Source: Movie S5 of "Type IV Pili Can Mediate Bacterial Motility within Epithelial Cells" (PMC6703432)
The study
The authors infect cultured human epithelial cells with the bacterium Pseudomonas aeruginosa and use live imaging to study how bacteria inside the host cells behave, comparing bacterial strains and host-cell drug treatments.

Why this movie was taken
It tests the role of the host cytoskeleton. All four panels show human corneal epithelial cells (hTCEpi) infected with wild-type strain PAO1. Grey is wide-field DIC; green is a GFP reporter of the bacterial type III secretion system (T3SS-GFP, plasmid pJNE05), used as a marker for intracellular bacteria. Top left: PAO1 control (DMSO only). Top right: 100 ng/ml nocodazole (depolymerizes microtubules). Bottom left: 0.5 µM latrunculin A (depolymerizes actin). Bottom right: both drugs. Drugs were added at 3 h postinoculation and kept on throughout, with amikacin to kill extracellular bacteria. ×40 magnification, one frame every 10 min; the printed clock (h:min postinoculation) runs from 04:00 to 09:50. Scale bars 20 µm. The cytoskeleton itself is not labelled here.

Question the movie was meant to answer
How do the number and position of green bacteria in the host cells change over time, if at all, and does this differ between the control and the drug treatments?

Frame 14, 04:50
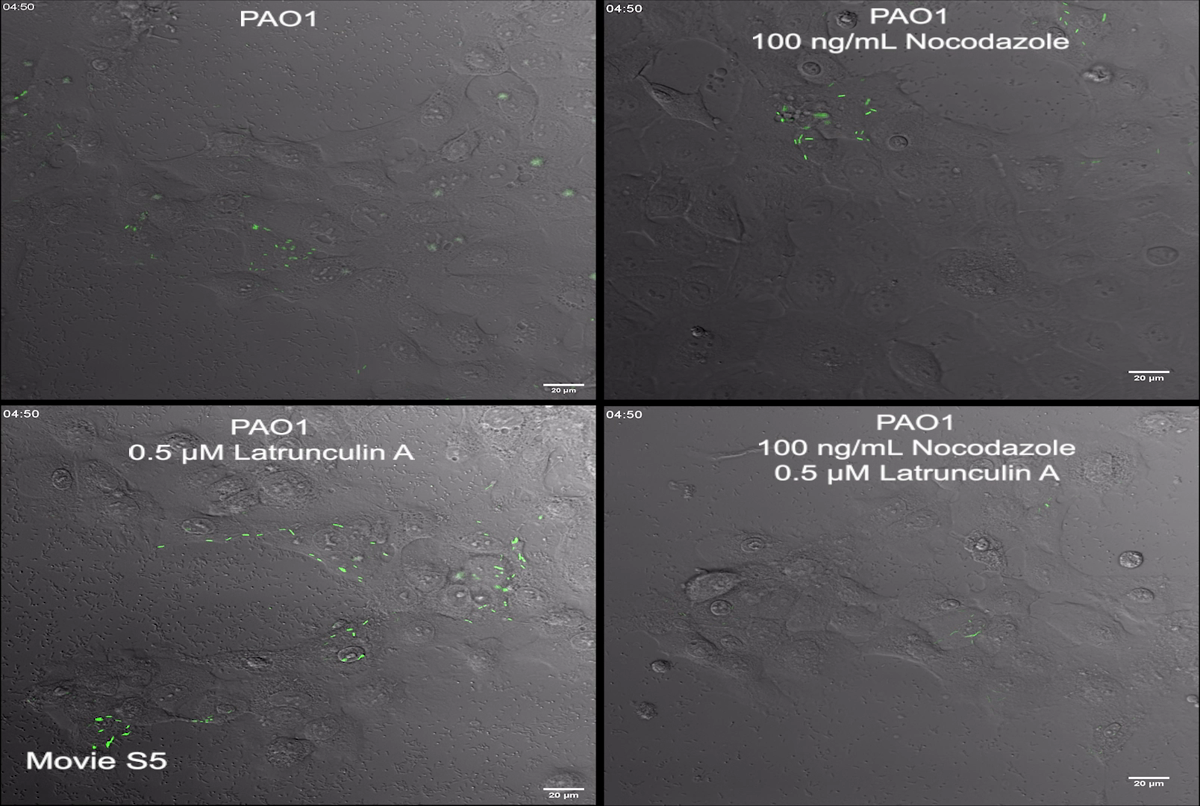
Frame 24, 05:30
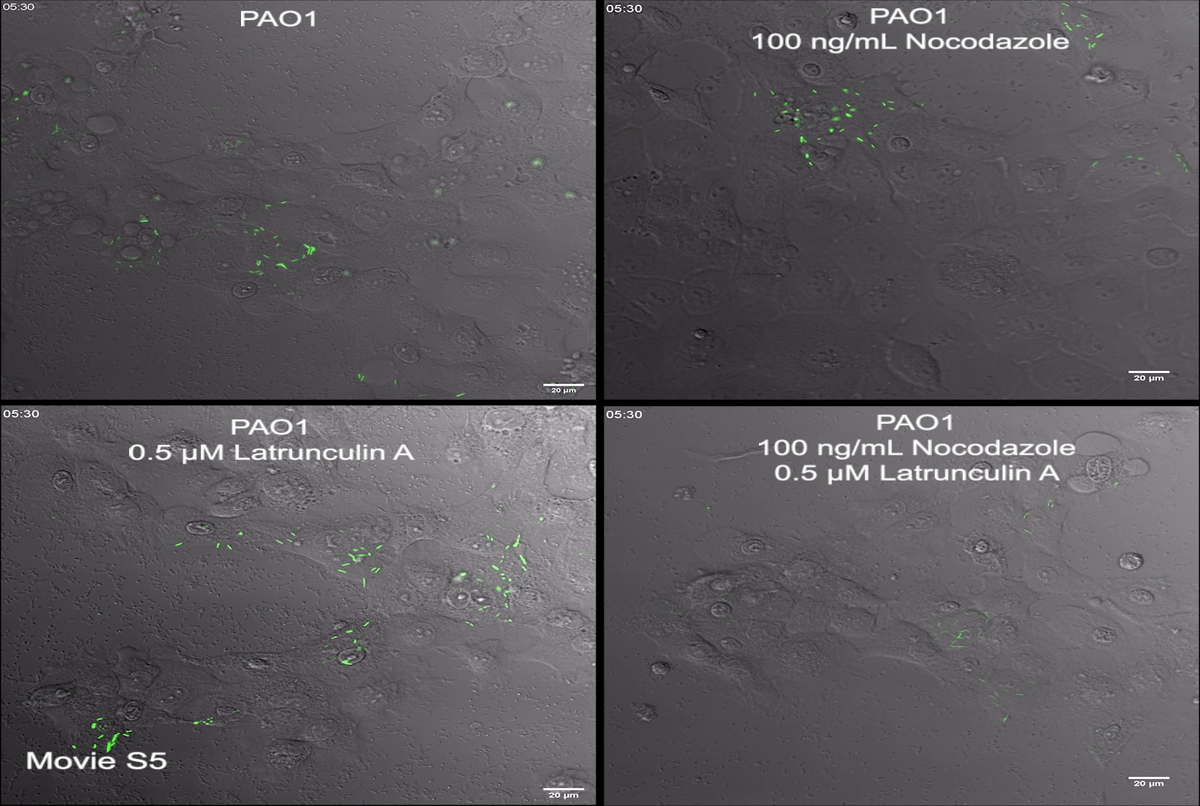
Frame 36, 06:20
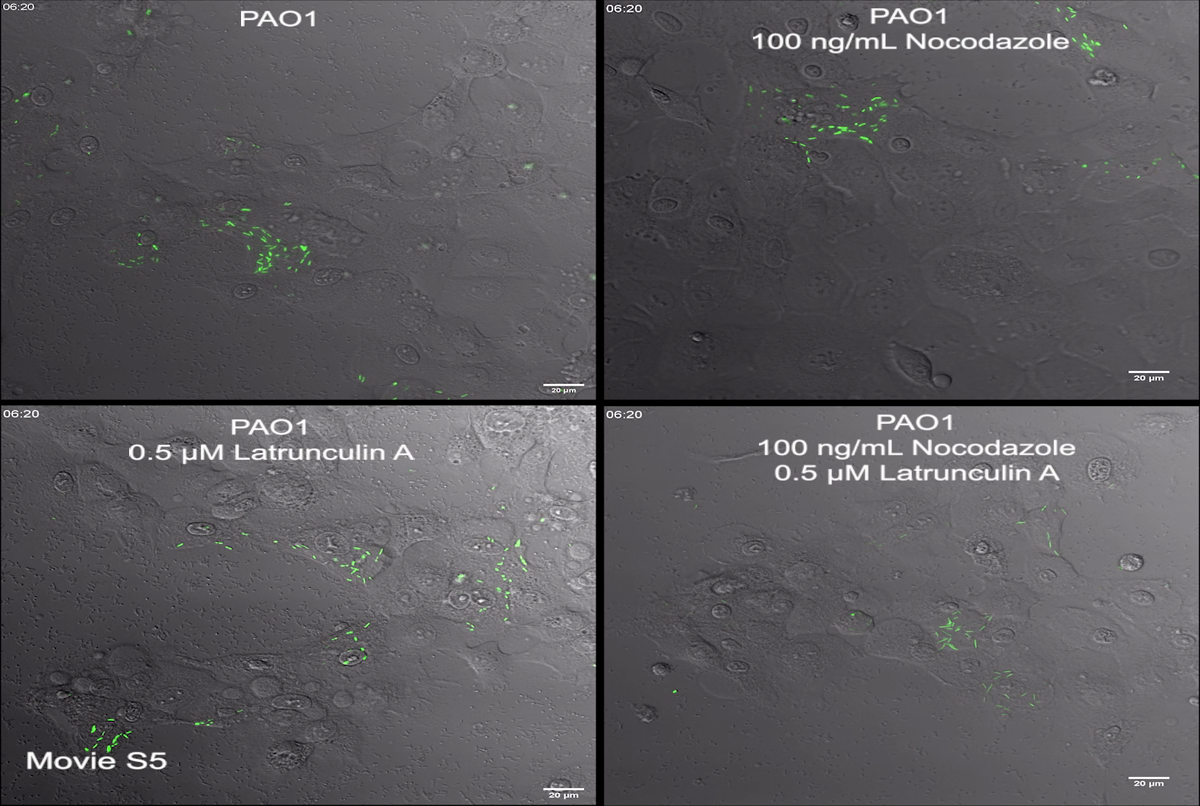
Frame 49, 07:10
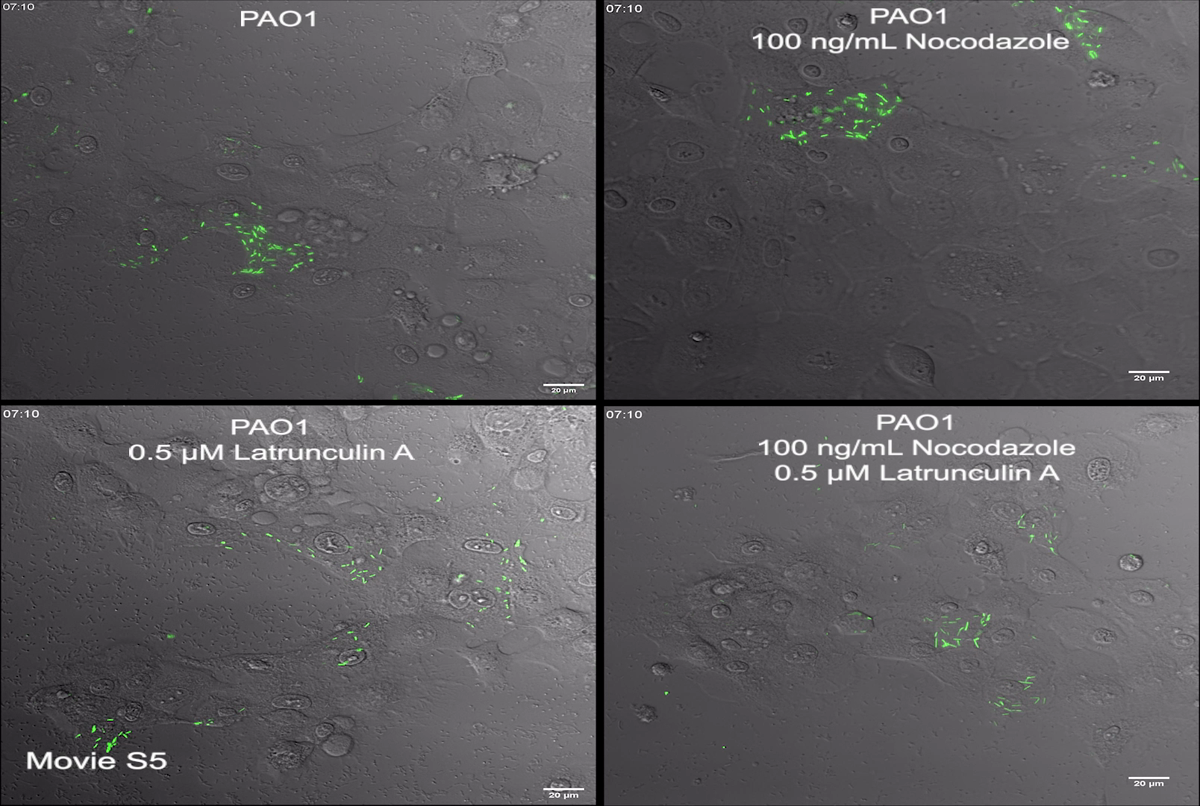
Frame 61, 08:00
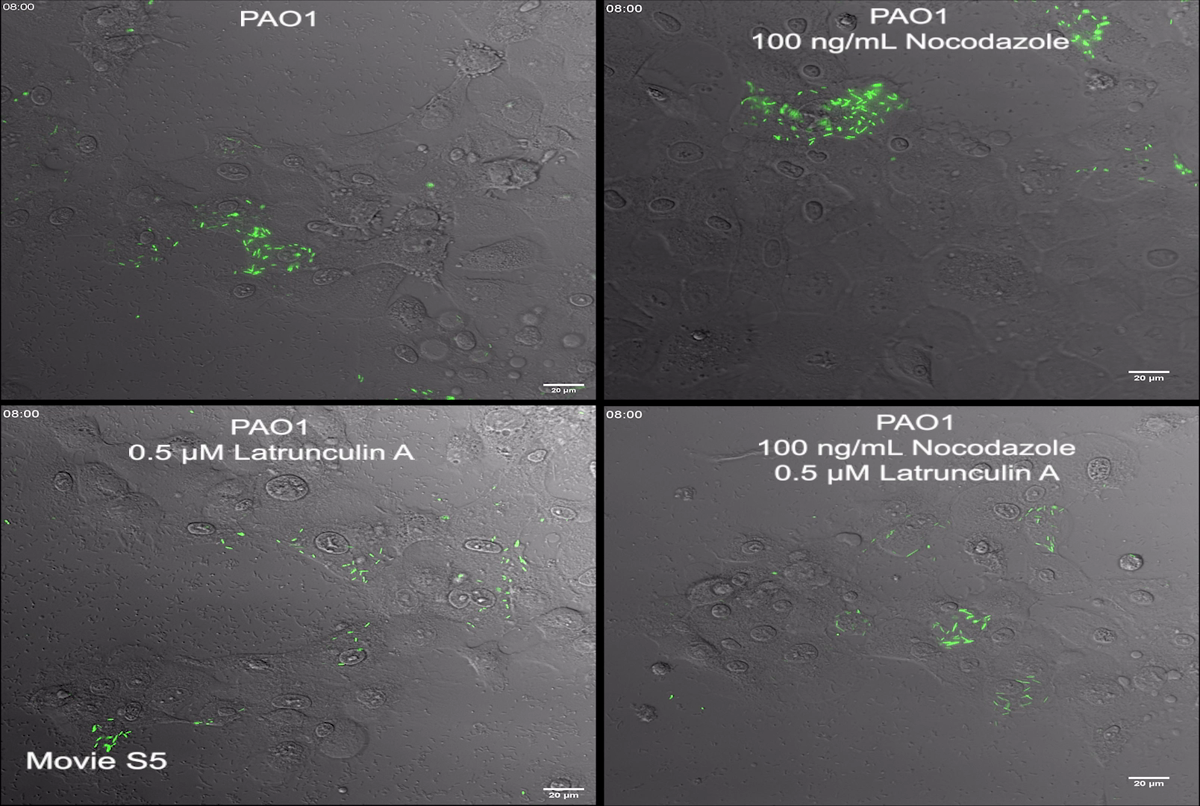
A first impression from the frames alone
Bacteria stop moving when their own host's nucleus becomes sharply rimmed, within about one or two sampling intervals. Seen: rods stop changing place within 10 min of nuclear sharpening at 04:20 in one latrunculin cell, around 06:20-06:40 in the broad latrunculin cell, and at about 07:30 in the main control cell. In a nocodazole cell without a sharp nuclear rim, rods keep rearranging to the end. Established: permeabilized hosts admit amikacin. Inference: a host-wide loss of membrane integrity acts as a switch that ends motility and growth together, so apparent drug differences may reflect the time of host death and not the cytoskeleton. Nuclear contour in DIC could then serve as a label-free death clock.

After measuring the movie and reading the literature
Bacteria freeze near their host cell's death
In four of seven scored infected cells, bacteria stopped moving within 20 minutes of a sharp change in the host cell's nucleus or vesicles, probably because the dying cell leaks and lets the antibiotic in, a link the same laboratory later reported with a death dye.

The cause cannot be tested in this movie: it has no death dye, no amikacin-free arm and no resistant strain. What can be tested is timing, and it holds only in part. Bacteria stopped moving within two intervals of their host's change in 4 of 7 scored cells; in one of those four the change was a bleb and vesicle rims, not a nucleus.

After correcting drift I asked how similar the green pattern is from one 10-min time point to the next. In healthy-looking hosts it is reshuffled; later it freezes. In the early latrunculin cell the nucleus turns crisp at 4:20 and cytoplasmic rods are fixed from 4:40. In the broad latrunculin cell the change is at 6:20-6:30, with rods fixed from 6:40. In the main control the nucleus changes at 7:30, but motion has already slowed by 7:20.

Lags over the seven cells run from -10 to +100 min. Stops follow their own host better than shuffled pairings (mean 33 vs 90 min, P = 0.004), but cells were hand-picked and some times read by eye. A double-drug cell moves for 100 min after its rim appears.

The proposed contrast is wrong. The nocodazole cell gains a nuclear outline at about 7:50; motion drops by 8:20 and green area stops rising at 8:10. It is no negative control.

Growth does not reliably end with motion. Green area plateaus near the change in three cells but rises afterwards in four; brightening of GFP may account for some of this. In the first cell, rods in or on the nucleus kept shifting for well over an hour while cytoplasmic rods mostly stayed put. That is one cell, in wide field, and a displacement test did not confirm it.

Elsewhere, 1 of 3 scored wild-type cells repeats the timing clearly, one is loose, and one is ambiguous because its rim fades.

The likely reason, inferred, is host membrane failure admitting amikacin. Source Fig 1C shows a nucleus becoming small, outlined and PI-positive between 6 and 9 h. The source passages use PI to show that bacteria live in viable cells and do not link death to stopping. The same group did so in 2022: PI staining coincided with loss of motility and replication, explained by antibiotic entry (PMC8853526), for an effector-null mutant.

What is left as new is wild type, with and without cytoskeletal drugs, and a rough label-free cue. Whether host death biased the published velocities is not shown. The result is real, loose in timing, and explained in kind.

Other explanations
1. Loss of the host cytosol itself (ions, energy, pilus traction) stops twitching without amikacin: about 15%, and it may contribute. For: C1 slows before the rim; green area rising after arrest (L1, L3) fits motion stopping before synthesis does, or GFP maturing. Against: PMC8853526 attributes arrest to antibiotic. Not separable here.
2. Crowding: about 4%. For: dense cells dominate C1 and N1 plateaus. Against: L1 froze with about 4-6 cytoplasmic rods; N1 moved at high density.
3. Shared time effect (phototoxicity, drug age): about 4%. Against: stops spread over almost 4 h and differ between cells of one panel.
4. Focus or measurement artefact: about 2%. For: higher density and brightness raise r, and some DIC changes are gradual. Against: the freeze is visible in raw montages at low density, drift was under 2 px per step, r at 40-min lag also rises.

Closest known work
Nearest: PMC8853526 (opened, passages read; same group, 2022). Same: hTCEpi cells, T3SS-GFP pJNE05, amikacin from 3 h, time-lapse. It says PI staining corresponded in time with loss of bacterial motility and replication, reflecting entry of PI and amikacin, and that survival in these assays depends on an intact host membrane. Differs: that timing statement is for the effector-null mutant, with PI and mostly hourly images. Left as new: wild type with and without cytoskeletal drugs, a rough label-free DIC cue, and per-cell lags in seven cells.
PMC10597407 (opened, passages read): PI timing of host death in the same assay; passages returned contain no DIC rim or motility stop.
PMC6703432 (source, passages read): PI and motility in separate statements.
PMC9765609 (not opened, listed): vacuolar persistence. A search for a label-free nuclear-rim death marker listed nothing relevant; that is a limited search.

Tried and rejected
The nocodazole contrast (soft nucleus, moving to the end) was rejected: outline appears about 7:50 and motion falls. A universal 10-20 min delay was rejected: it fails in 3 of 7 cells and for L1 nuclear rods. Motility and growth ending together was narrowed to 3 of 7 by green area. Automated change-points disagreed in places: C1 contrast steps at 6:20 but template at 7:30; C3 contrast 5:30, template jump 5:50 and change-point 6:20; L3 template drifts with no step; a motion change-point for C3 has poor fit (r2 0.40). First regions for N2, N3, B1 and B2 missed the bacteria; B1, B2 and N2 were redrawn. Nearest-neighbour displacement was discarded because flickering rods gave false jumps of about 10 px in both L1 groups, so it does not confirm the nuclear/cytoplasmic difference. L4, B1 and N2 had no scorable nucleus and were left out; C2 was left out as mixed cells.

